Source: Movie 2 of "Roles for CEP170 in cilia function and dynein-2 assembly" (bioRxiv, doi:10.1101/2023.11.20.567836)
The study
The authors knock out CEP170, a protein of the sub-distal appendages of the mother centriole, in human RPE1 and mouse IMCD3 cells, and examine primary cilia and intraflagellar transport (IFT), the motor-driven movement of material along the cilium.

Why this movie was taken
It is one of three live examples (Movies 1-3) from wild-type and CEP170 knockout lines; the file name gives this one as knockout clone A2B10. The cells are mouse kidney IMCD3 cells expressing IFT88, a component of the IFT-B complex, tagged with three copies of NeonGreen (shown in grey). They were serum starved for 24 h to induce cilia and imaged by TIRF microscopy at 37°C. Single panel, an individual cilium; one frame every 100 ms, clock 0.0 to 29.9 s. Scale bar 2 µm (from the figure legend). The authors state that tip and base cannot be told apart in these recordings.

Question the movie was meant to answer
Does IFT88 move along the cilium in cells without CEP170, and if so in which directions, how fast and how often?

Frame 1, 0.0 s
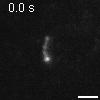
This CEP170 knockout kidney cell has built a primary cilium and loaded it with IFT88: the NeonGreen-tagged protein fills a slightly bent shaft about 2 µm long, so losing CEP170 has not prevented ciliation or IFT-B entry here. The axoneme, a bundle of doublet microtubules, grows from the mother centriole. From other work, IFT-B and IFT-A complexes gather at the base and assemble into trains, which kinesin-2 carries to the tip; there they are remodelled, and dynein-2 returns them. The trains deliver tubulin and signalling proteins and help retrieve membrane receptors. CEP170 sits on the sub-distal appendages, which anchor cytoplasmic microtubules outside the cilium, so its loss might alter the supply or loading of trains or motors without blocking transport itself.

IFT88 is unevenly distributed now. One end holds a large, compact pool, the opposite end a weaker one, and the shaft between carries fainter patches that are probably trains or clusters of trains. The large pool could be material queued at the base or trains turning around at the tip; the authors cannot tell which, and TIRF also favours whichever part lies closest to the glass. A single frame cannot show motion, so the test is whether these patches travel, in both directions, and at motor-like speeds.

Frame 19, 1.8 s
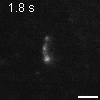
IFT88 is being rearranged along the shaft within about two seconds, while the two end pools stay in place. The fairly continuous shaft signal has become patchier: a compact focus now sits near mid-shaft, with a weaker stretch between it and the fainter end pool. With the cilium's outline nearly fixed, bending alone is an unlikely cause, so IFT-B material is probably being redistributed inside.

Trains converging, passing each other or bunching at mid-shaft could all produce such a focus, as could a brief stall or a local change in height in the TIRF field. Mammalian IFT trains typically run at several tenths of a micrometre per second in other work, enough to cross a good part of this cilium in this interval. However, the mid-shaft signal shifts only slightly and unsteadily, and no patch can be followed from one end to the other. The interval therefore fits ongoing transport without CEP170, but gives no direction or speed. The large pool's dimming is within its flicker, so it does not show a train leaving.

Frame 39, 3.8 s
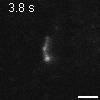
IFT88 now spreads through the stretch of shaft between mid-cilium and the weaker end, while that end's compact pool fades. The gap fills by 2.1 s and stays filled as the end focus dims, so this outlasts single-frame flicker. Between about 2.9 and 3.4 s a faint bead also shifts roughly 0.2 to 0.4 µm from that end toward the bend, which favours IFT-B trains leaving the end. The bead is barely brighter than its surroundings, so this is tentative, and the end tilting away from the glass could also dim it.

The mid-shaft focus weakens and strengthens but returns to the same place, at the bend. A single train moving steadily at about 0.5 µm/s would have travelled roughly 1 µm, so this is probably not one train in continuous motion. My earlier reading of it as redistributed material was too confident: it may mark where trains pause or pass one another, or where the bend lies closest to the glass. The large pool persists, with a small neighbouring spot whose direction is unknown.

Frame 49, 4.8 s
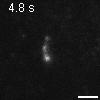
IFT88 regathers at the weaker end of the cilium. Its focus is back by 4.6 to 4.8 s, while the stretch between it and mid-shaft, still filled at 4.3 s, has thinned by 4.8 s. IFT-B trains that were spread along this half may have run into that end and collected there. At about 0.5 µm/s, the roughly 1 µm from the bend would take about 2 s, which fits the gap filling at 2.1 s and the focus returning now. No discrete patch can be followed toward the end, though, so this remains a guess, and a small change in the end's height above the glass could also restore it. Departure shortly before and arrival now are compatible, since trains can use this half in both directions.

The focus at the bend barely moves, which strengthens the case for a pause site or a low point in the shaft. IFT88 also extends from the large pool toward the bend, but only in the latest frame, so it does not yet count as a train leaving or arriving.

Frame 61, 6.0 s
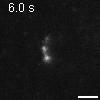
IFT88 gathers more tightly at the bend in mid-shaft. It is drawn out along the shaft at 5.0 to 5.2 s, then compact and brighter from 5.4 s, and it stays prominent to 6.0 s. IFT-B trains may be catching up with or meeting others there; the extension from the large pool at 4.8 s, and the continuous signal from pool to bend just after it, make that pool one possible source. The weaker end is another, since its focus loosens into a faint streak over the same interval. No patch can be followed from either end, so the gathering gives no direction or speed, and the bend settling closer to the glass would look similar.

The focus again shifts by only about 0.1 to 0.2 µm, far less than steady motor transport would give, which supports a place of pausing or crossing, or a low point. My reading of trains collecting at the weaker end now looks too strong, because that focus did not last.

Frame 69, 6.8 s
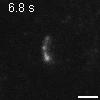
The mid-shaft gathering of IFT88 breaks up, and part of it probably moves toward the large pool. The bend focus, broad and bright at 6.0 s, draws out toward that pool by 6.1 to 6.3 s. A separate patch lies between them at 6.4 s and lies closer to the pool at 6.5 s; by 6.8 s the focus is smaller, a gap has opened beside it and the pool carries an extension on its bend-facing side. Followed frame by frame, the patch covers roughly 0.5 µm, at about 0.6 to 1 µm/s. That is at or somewhat above the 0.3 to 0.7 µm/s usual for mammalian IFT (PMC4171540), but the path is very short.

This is the best hint so far of directed transport without CEP170. The patch blurs into the pool by 6.6 s, so its arrival is less certain than its departure from the bend. Without knowing base from tip, the direction cannot be assigned to kinesin-2 or dynein-2. A residual focus stays at the bend, which still fits a pause site or low point; the fuller signal in the weaker half is too recent to count.

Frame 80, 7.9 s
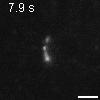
IFT88 stays parked at the bend while the thinner signal on either side is rearranged. Over this 1.1 s the bend focus keeps its place to within about 0.1 µm, although a train moving at 0.5 µm/s would have covered more than half a micrometre. A held train or a low point in the shaft still explains this best.

On the large-pool side, the extension that reached the pool at 6.8 s lingers about 0.3 to 0.4 µm from the pool's centre instead of disappearing into it. A link to the bend is thin at first, weakens at 7.5 s, and forms a continuous band at 7.7 to 7.9 s. IFT-B trains may be waiting beside the pool, or new ones may be starting out from it; neither has travelled a measurable distance yet.

In the weaker half, the fuller signal at 6.8 s did not last: by 7.9 s a patch near the end is separated from the bend by a gap. That patch alternates between compact and drawn-out without net travel, so it gives no direction.

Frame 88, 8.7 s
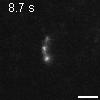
IFT88 between the large pool and the bend condenses and probably joins the bend focus, the reverse of the movement suggested around 6.8 s. The band seen at 7.9 s becomes beaded by 8.2 to 8.3 s, with a separate patch roughly 0.4 to 0.5 µm from the bend. At 8.4 s this patch blurs into a drawn-out bend focus, and by 8.6 to 8.7 s the bend is brighter with a shorter tail, while the pool stands more clearly apart.

An IFT-B train leaving the pool and catching up with held material would explain this sequence. Followed from 8.0 to 8.6 s, the crest of the signal moves about 0.4 µm, or 0.5 to 0.8 µm/s, a normal to slightly fast pace for mammalian IFT. As the bend gains signal the neighbouring stretch loses a similar amount, so material has probably shifted from one to the other, although the final merging is not resolved. Travel both ways along this half now looks likely without CEP170, with each direction seen only over a very short path.

The bend focus again stays in place. A thin link toward the weaker end comes and goes, giving no direction.

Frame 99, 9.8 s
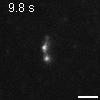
IFT88 concentrates further at the bend, which by 9.8 s outshines the large pool, while the weaker end loses its compact focus. The bend focus is broad at 8.9 s, compact from 9.1 to 9.2 s and brightest at 9.6 to 9.8 s, all without leaving its place. IFT-B trains arriving and being held there would explain this.

The weaker half is one likely source. A small patch lies about 0.5 µm from the bend at 9.2 s, and its crest seems to close on the bend by about 9.5 s, at very roughly 0.5 µm/s, before it is lost in the bright focus. By 9.8 s the bend carries a tail toward a diffuse, fading end. The weaker half and the pool each give up only a little signal, so trains probably come from both sides. The cilium's total signal rises by about 6%, so the bend dipping slightly toward the glass could add to the brightening, and the speed is not secure.

IFT88 links pool and bend again at 8.9 s, as material behind the train that joined the bend; this link is thin and patchy by 9.8 s.

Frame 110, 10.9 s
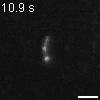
The held IFT88 at the bend disperses, and much of it moves into the weaker half of the cilium. The bend focus stays compact and bright to about 10.2 s, creeps roughly 0.1 µm toward the weaker end, then dims through 10.5 and 10.7 s and is drawn out along the shaft in both directions by 10.9 s, while a streak joins it to the weaker end. From 10.2 to 10.8 s the weaker half gains more than half of what the bend loses, and total signal falls only about 5%, so bleaching alone does not explain the change. IFT-B trains released from a pause would fit.

The crest of the released signal advances about 0.3 µm between 10.7 and 10.9 s, around 1 µm/s or more, fast for one mammalian train. The streak had already reached the end faintly by 10.7 s, so some trains were probably ahead of it. Slight rocking could move brightness from bend to end, but would not readily produce a crest travelling between them. Base and tip are unknown, so the motor cannot be assigned.

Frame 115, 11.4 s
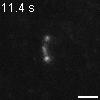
IFT88 released from the bend runs into the weaker end of the cilium. The streak reaching the bend at 10.9 to 11.0 s detaches by 11.1 s as an elongated patch, which then shortens toward the end and is a compact focus by 11.3 to 11.4 s, with a gap left behind it. Joined to the crest that left the bend at 10.7 s, this makes about 0.8 µm in 0.7 to 0.8 s, roughly 1 µm/s. That is above the 0.3 to 0.7 µm/s commonly reported for mammalian IFT (PMC4171540), and part of the apparent shift comes from the patch's rear fading, so the true speed may be lower. A motor-driven IFT-B train running into the end without CEP170 is still the best reading; the direction cannot be called anterograde or retrograde.

At the same time the rest of the bend focus loosens the other way, and by 11.4 s an even band reaches the large pool. The far edge of this signal moves about 0.3 µm toward the pool from 10.9 s, near 0.6 µm/s. Held trains therefore probably leave the bend in both directions at once, which supports the release I proposed at 10.9 s.

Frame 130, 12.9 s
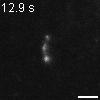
IFT88 that left the bend in both directions settles at the two ends. On the large-pool side, the leading signal moves on from about 0.55 to about 0.3 µm from the pool's centre by 11.8 to 12.0 s and merges with it, at roughly 0.4 to 0.6 µm/s. IFT-B trains running into the pool fit best, since the band between bend and pool thins after 12.2 s. A focus then re-forms at the bend by 12.6 s, in its usual place.

At the weaker end the focus stays compact and keeps its position throughout. It dims by about a fifth between 11.4 and 12.9 s, so some material may be leaving, but most of the arriving IFT88 is still there more than a second later. A faint link reaches the bend by 11.9 to 12.2 s and is fuller at 12.5 s, and from 12.6 s a patch adjoins the bend on this side and stays there to 12.9 s. Trains from the end could have supplied it, yet no patch can be followed between end and bend, so a return run is not shown. The clearest movement in this interval is toward the large pool, opposite to the run into the weaker end at 11.4 s, so transport in both directions looks more plausible without CEP170.

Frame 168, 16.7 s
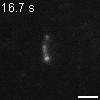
IFT88 stops concentrating at the bend and spreads along the half of the cilium that leads to the large pool. The bend focus is compact at 13.5 to 14.2 s, weakens by 14.8 s, and from 15.4 s forms part of a band toward the pool that persists to 16.7 s. Held IFT-B trains moving off toward the pool would explain this, as at 11.4 s, but so would trains entering from the pool. Late in the interval a spot about 0.4 µm from the pool, present from 16.1 s, begins to shift toward the bend by 16.7 s, which hints at entry, though it blurs into the band. Overall dimming, probably bleaching, contributes, though it would not by itself redistribute the signal.

In the weaker half, the patch that had formed beside the bend seems to draw out toward the end as this stretch fills at 13.5 s; the stretch then thins, and the end focus strengthens at 14.8 s. A train running from bend to end would fit, but the signal is faint. A weaker streak at 16.1 s again gives way to a gap. Repeated passage of trains fits, as does rocking. IFT88 keeps redistributing without CEP170, but gives no secure new direction or speed.

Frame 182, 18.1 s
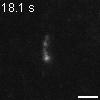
IFT88 that had sat at the bend divides, and its two parts draw apart along the cilium. A compact bend focus at 16.9 to 17.1 s is split in two by 17.2 to 17.3 s. The brighter part shifts about 0.2 µm toward the large pool by 17.3 to 17.4 s and then dims into the band there. The fainter part lies just on the other side of the bend at 17.4 to 17.6 s, and by 17.9 to 18.1 s it is a distinct focus about 0.35 to 0.4 µm from the old bend position, toward the weaker end. Counted from 17.4 s, when it was already partly displaced, it moves only about 0.3 to 0.4 µm/s, within the slower range for mammalian IFT. Both ends keep their positions, so the whole cilium has not drifted.

This is the largest shift of a mid-shaft focus so far, and a low point in a rigid shaft would not send signal both ways; IFT-B trains paused together and then released in opposite directions fit better. The fainter part loses its outline around 17.5 to 17.7 s, so a train coming from the weaker end could still leave a similar patch. Transport without CEP170 gains support, but which motor carries which part remains unknown.

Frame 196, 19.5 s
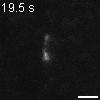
IFT88 probably completes a run from the bend into the weaker end of the cilium. The patch seen in that half at 18.1 s draws out toward the end at 18.3 s and is replaced by a compact end focus by 18.6 s, which lasts to 19.5 s. Linked to the shift that began at 17.4 to 17.6 s, this makes about 0.7 to 0.85 µm in 1.0 to 1.2 s, or 0.7 µm/s, at the upper end of the usual range for mammalian IFT (0.3 to 0.7 µm/s; PMC4171540). This continuation makes entry from the weaker end, my alternative at 18.1 s, less likely, although the streak at 18.3 s and dim signal already at the end keep the speed approximate.

IFT88 next to the large pool then forms a second bright spot about 0.35 to 0.4 µm toward the bend, between 19.0 and 19.5 s, as the pool itself dims and the stretch beside it gains signal. An IFT-B train leaving the pool fits best, with the spot moving away at roughly 0.5 µm/s. Without CEP170, directed transport looks more convincing, but its motor remains unassigned.

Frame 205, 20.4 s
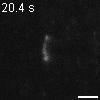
IFT88 that separated from the large pool travels on toward mid-shaft, halts there briefly, and then partly spreads into the weaker half of the cilium. The bright spot about 0.4 µm from the pool at 19.5 s lies 0.7 to 0.75 µm away by 19.9 to 20.1 s, with a gap opening behind it while the pool keeps its place. Including the separation that began at 19.0 s, it moves steadily at about 0.5 to 0.6 µm/s, a typical pace for a motor-driven IFT-B train. Trains approaching the pool cannot explain a crest that moves away from it, although the spot loses its outline at 19.6 s.

The spot stays put from about 20.0 to 20.3 s. It halts roughly 0.3 µm short of the bend position where earlier foci sat, so trains do not pause at only one fixed site, and a single low point in the shaft cannot account for every stop. By 20.4 s it dims and a band runs from it into the weaker half, while the cilium's total signal falls only slightly. Part of the held material has probably been released onward; a smaller remnant stays behind. Departure from the pool without CEP170 is now the clearest run so far; its motor remains unassigned.

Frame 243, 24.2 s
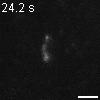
IFT88 released from mid-shaft runs into the weaker end of the cilium. From the band that formed at 20.4 s, a patch lies near the bend at 20.5 to 20.6 s and its crest advances through the weaker half, reaching the end by about 21.3 to 21.5 s. This covers about 1 µm at roughly 0.9 µm/s, somewhat fast for mammalian IFT. Between 20.0 and 21.0 s the weaker half gains about as much signal as mid-shaft loses and the total hardly changes, which favours an IFT-B train changing place over the end settling closer to the glass. The end focus is then compact and bright from 21.7 to 22.5 s. Joined to the departure at 19.0 s, this is probably one passage from pool to opposite end in about 2.4 s, with a short halt on the way.

The end focus dims by 22.9 s as a patch appears toward the bend. That patch seems to move on toward the large pool, by 0.3 to 0.4 µm between 22.8 and 23.4 s at about 0.5 µm/s, and similar faint signal nears the pool by 24.2 s, when the pool is loose and extended toward the bend. Trains returning that way would fit, but the signal is too faint to be sure. No strong focus re-forms at the bend, which suggests pausing is intermittent, not a constant block.

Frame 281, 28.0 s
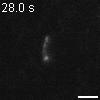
Two IFT-B trains run in close succession toward the weaker end of the cilium, the clearest directed transport in this recording. A spot sits at the bend at 25.0 s, is a distinct focus well into the weaker half by 25.3 to 25.4 s, and joins the end by 25.7 s: about 0.9 µm at 1.0 to 1.3 µm/s. About 0.4 s behind it, a second spot starts nearer the large pool at 25.4 s and follows for 0.6 to 0.7 µm at about 0.9 µm/s. It slows just past the bend by 26.1 s and does not obviously reach the end. The end focus is brighter afterwards, while the stretch beside the large pool is dimmer, as expected if trains carried IFT88 away from it. Both spots move the same way while the two ends keep their places, which rocking would not readily produce. The speeds are high for mammalian IFT (0.3 to 0.7 µm/s in PMC4171540) and rest on short paths.

The large pool, loose and drawn toward the bend at 24.2 s, is compact by 26.1 s and remains so to 28.0 s. Its extension was probably feeding these trains, so departure is now likelier than arrival. From 26 to 28 s little moves: faint signal remains just past the bend, and the end focus lengthens and dims by 28.0 s, too recently to count. With base and tip unknown, the motor remains unassigned.

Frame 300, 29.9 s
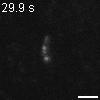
IFT88 leaves the weaker end and gathers at the bend once more as the recording ends. The end focus is compact at 28.3 to 28.6 s, then moves inward, about 0.2 to 0.3 µm by 29.1 s and about 0.45 µm by 29.5 s, leaving a dim stub of signal at the end itself. This is about 0.5 µm/s, a typical pace for mammalian IFT. Because the stub keeps its place, the end has not simply retracted, and an IFT-B train leaving it fits best. The signal becomes diffuse near the bend after 29.5 s.

Signal also moves in from the other side: a patch 0.6 µm from the large pool at 29.0 s shifts toward the bend and blurs into a band there by 29.3 s. From 29.6 s the two approach each other, and by 29.9 s a bright focus sits at the bend with a smaller one beside it toward the pool. Trains meeting or passing would explain this gathering, which recalls those near 6 and 10 s; rocking could add to it.

Overall, IFT88 keeps moving without CEP170 for 30 s, with several runs toward the weaker end at about 0.5 to 1.2 µm/s and fewer, fainter ones the other way, of which this last is the clearest. Neither their true frequency nor a difference from wild type can be judged from this cilium alone.

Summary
IFT88 marks IFT-B, which in other systems travels in trains: kinesin-2 carries them to the ciliary tip and dynein-2 returns them. This CEP170 knockout cell has a primary cilium about 2 µm long, already loaded with IFT88 at 0.0 s. A large pool occupies one end and a weaker pool the other, with a nearly continuous shaft signal between them.

IFT88 is then moved repeatedly along the shaft while both ends keep their places to within about 0.15 µm. It gathers at the mid-shaft bend (5.4–6.0, 9.1–10.2 and 29.9 s) and disperses again, at 10.7–12.0 and 17.1–18.1 s in both directions at once. The clearest runs go toward the weaker end: bend to end (10.7–11.4, 17.4–18.6 s), pool to end with a short halt (19.0–21.5 s), and two runs in succession at 25.0–26.1 s. Opposite runs are fainter: bend toward pool near 6.1–6.6 and 10.9–12.0 s, and end toward bend at 28.6–29.5 s. The whole signal dims by about a third, probably mainly through bleaching. Slight rocking in the TIRF field could add to brightness changes, but does not readily explain spots travelling along the shaft.

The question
The movie answers much of this. IFT88 enters the cilium without CEP170 and moves along it. The best evidence is 19.0–21.5 s, when a spot leaves the large pool, halts near mid-shaft and continues to the weaker end, and 25.0–26.1 s, when two spots follow each other the same way. Movement toward the weaker end clearly exceeds chance. Movement the other way does not when the recording is taken as a whole, but the 28.6–29.5 s run is clear, so transport in both directions is very likely. Rough speeds are 0.5–1.2 µm/s toward the weaker end and 0.4–0.9 µm/s the other way, from short paths with blurred outlines; published mammalian values are 0.3–0.7 µm/s (PMC4171540), and the wild-type example recorded the same way includes runs from about 0.45 to 1.0 µm/s. At least five runs toward the weaker end and about three opposite ones can be traced in 30 s, but merging patches make these minimum counts, not frequencies. With base and tip unknown, no run can be called anterograde or retrograde, and one cilium per line allows no comparison.

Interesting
1. IFT88 repeatedly concentrates at the bend (6.0, 10.2, 29.9 s), then leaves in both directions. Trains may pause or cross there, perhaps where the axoneme changes structure. The recurrence is clear; the cause is uncertain. The bend may lie nearest the glass, but a train at 20.0 s halted about 0.3 µm away, so one low point does not explain every stop. A membrane or axonemal marker imaged alongside IFT88 would control for height, and correlative electron tomography could reveal the structure.

2. IFT88 keeps a larger pool at one end, yet that pool loses nearly half its signal while the weaker end stays about constant (0–3 versus 27–30 s). Bleaching alone should dim both alike, so net transfer or a change in height probably contributes. The pool could be a base reservoir or a tip turnaround site. A centriole marker would identify the base, and bleaching the pool would measure its exchange.

3. IFT88 reaches the weaker end by 25.7 s and the next clear departure begins about 3 s later (28.6 s); after the arrival at 11.4 s the focus also stays for more than a second. This could mean that trains are held and rebuilt before leaving, or that different trains arrive and depart; my confidence is low. Photoactivating IFT88 at that end, with the base labelled, would show whether the same molecules return.

